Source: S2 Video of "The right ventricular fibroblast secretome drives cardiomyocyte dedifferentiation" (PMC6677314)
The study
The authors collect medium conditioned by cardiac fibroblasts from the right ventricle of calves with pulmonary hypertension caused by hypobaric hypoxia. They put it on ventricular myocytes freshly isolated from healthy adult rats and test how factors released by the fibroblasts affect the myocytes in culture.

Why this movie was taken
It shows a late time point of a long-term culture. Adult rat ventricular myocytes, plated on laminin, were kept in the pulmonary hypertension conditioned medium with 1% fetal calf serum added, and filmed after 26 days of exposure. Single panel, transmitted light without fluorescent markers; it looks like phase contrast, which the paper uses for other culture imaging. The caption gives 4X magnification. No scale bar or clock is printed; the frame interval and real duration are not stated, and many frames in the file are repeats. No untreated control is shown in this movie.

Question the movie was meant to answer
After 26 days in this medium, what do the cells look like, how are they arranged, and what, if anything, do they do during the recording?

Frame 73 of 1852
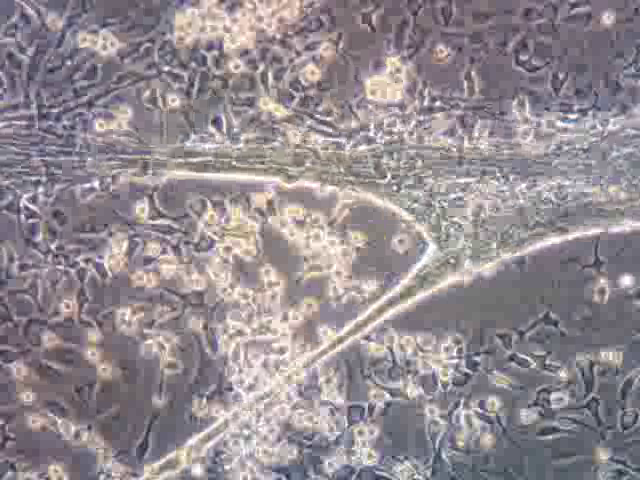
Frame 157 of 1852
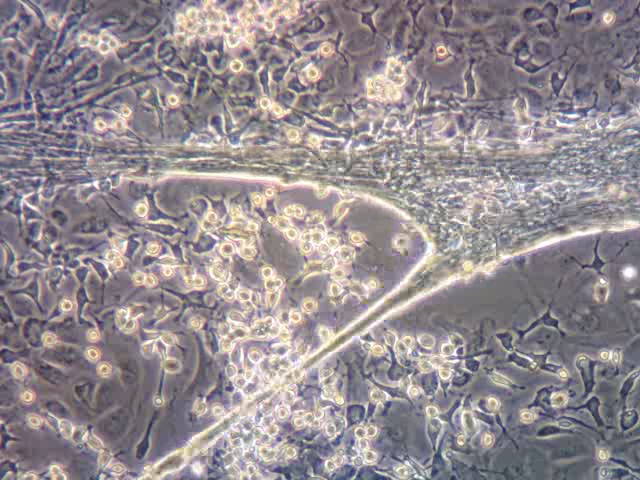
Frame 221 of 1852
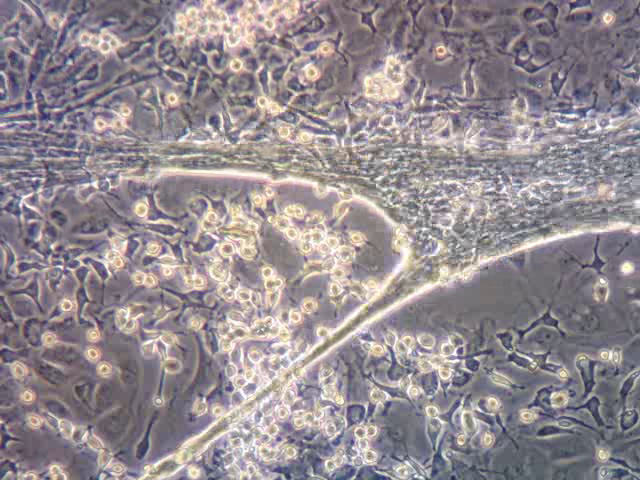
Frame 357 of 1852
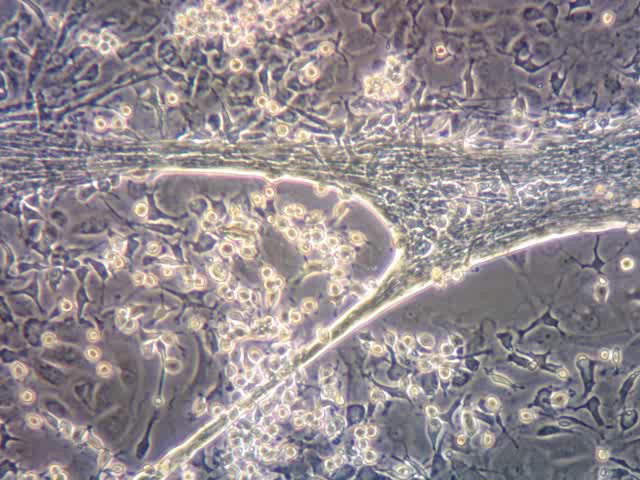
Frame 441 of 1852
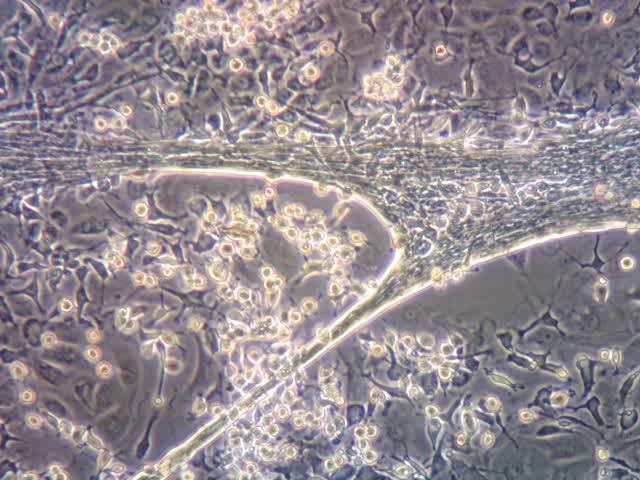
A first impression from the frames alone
Fan-shaped far end of the strand shifts opposite to the main pull during beats. Seen: elongated cells radiate from the end of the upper strand like an anchorage, and my notes record a slight shift of this fan away from the broad side during pulls. Simple traction from the broad side should drag it the other way. Inference: a second contractile group beyond the view is activated nearly together with this one, so impulses may travel along the thin strand. If so, the strand conducts electrically as well as carrying load. Rotation or out-of-plane tilt is an alternative.

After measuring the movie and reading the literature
Heart-cell cord pulled both ways each beat
In one 26-day culture of rat heart cells, each of 21 recorded beats pulls the main cord to the right while a fan of cells at its far left end shifts left, which suggests, but does not prove, a second beating region just outside the picture.

The tests that would settle this (a wider view, a calcium or voltage dye, cutting the strand) are not available, and the only other movie cannot stand in. What follows concerns one cord in one culture.

With each beat the broad right side pulls the cord right, the fork moving about 30 pixels. The first reader said a fan of elongated cells at the cord's far left end moves the other way. It does, in 21 of 21 beats, by about 2-2.5 pixels in full beats, against rest noise of about 0.05 pixels and a still background. Sharp and blocky frames agree.

Why would a cord's end move away from the side that pulls it? I favour a second contractile region just off the left edge. The leftward motion grows toward that edge in 16 of 21 beats; four of the five exceptions are captures taken during relaxation, one is a marginal peak. In full beats the motion is largest on the cord axis and points off-image. The fan also has its own sequence: its top leads and lets go early while its bottom holds, a ratio that separates 5 rising from 13 falling captures without overlap. A single rigid pivot would keep that ratio fixed. In 7 of 9 testable beats the left strand slips further left as the right side relaxes, as when one side of a tug-of-war lets go.

One result goes against me. The fan is displaced before the fork moves in one early capture (1693-1701), and fork and fan are out of step. But matched against the nearer upper strand, mean fan displacement is about the same during rise and fall. Timing alone therefore does not exclude a passive response to that strand. The argument rests on the spatial pattern, and I lower the probability to 0.75.

Seen: opposed motion, edge growth, and an order in which the lower strand moves last. Untested: the second region, its activity, and electrical conduction. If the region is real, near-synchrony in all beats implies coupling or a common pacemaker. The strand need not be the route: neighbouring layers might conduct, and aggregates can probably synchronise mechanically (PMC8313529).

The source paper says cells beat and islands grow and become more structured; no opened figure shows this culture or its motion. Nearest work is PMC7511828, where one electrical wave starts contraction at several sites and a central area may be stretched. What is left as new is the setting: a cord made by dedifferentiated adult myocytes, seen once.

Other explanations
(1) Passive pivot, lever or delayed elastic response (0.12). For: mean fan shift tracks the upper strand in rise and fall. Against: fork-driven version fails; the field is mostly translation with rotation 0.005 rad; top/bottom ratio changes between phases, though a sluggish elastic tissue might also do this.
(2) Contraction of the fan cells themselves (0.10). For: 5/21 beats lack clear edge growth. Against: 16/21 show it, with convergence off-image.
(3) Out-of-plane tilt (0.02): would not predict off-image convergence. Not testable in one focal plane.
(4) Stage shake, drift or focus (<0.01): background within 0.1 px per beat; slow 2 px drift is separate.
(5) Compression or repeated frames (<0.02): early beat is blocky, but sharp frames agree. Row-by-row readout could affect delays between rows, and the fan's top/bottom ratio compares rows 60 and 150, but it cannot make same-row regions move in opposite directions.
Separate question, route of coupling: strand, surrounding layers, common pacemaker and mechanical triggering cannot be told apart here.

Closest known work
Nearest: PMC7511828 (passages opened): motion vectors in stem-cell heart sheets; one electrical wave, contraction starting at multiple sites, a central region suggested to be passively stretched. Same: several contraction sites with stretched tissue between. Differs: iPS monolayer with electrodes, no cord. Left as new: only the setting, a cord grown from dedifferentiated adult ventricular myocytes at 26 days, in one example.
PMC3123623 (passages opened): heart cells synchronise through fibroblasts with ms delays; electrical recording in cell chains.
PMC8313529 (passages opened): two aggregates probably synchronised by mechanical coupling alone; supports that route; compressed spheroids.
PMC6811548 (passages opened): beating clusters from adult guinea pig pacemaker cells expand and synchronise over weeks; no opposed pulls described in the passages read.
PMC6895104 (abstract only): image correlation of beating homogeneity and propagation.

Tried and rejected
Global-median tracking replaced by per-beat rest frames because of 2 px drift. Forward matching failed at the border (false 0.0 at x=16), so backward matching used; it still gave 0.0 at x=14 in beats 361 and 861. Weak beats (277, 361, 753, 861) first looked like independent fan contractions; they fit late relaxation captures, so no uncoupling is claimed. My earlier claim that hysteresis rules out a passive fan is narrowed: it holds against the fork but not for mean fan shift against the upper strand. A fan lead over the upper strand is not claimed (one early beat, possible saturation). Further-left strand shift in relaxation failed in 2 of 9 beats. S1 tracking gave codec noise. Lower-edge patch unstable, not used except at rest in 1693. Conduction velocity not computed: no scale or clock.

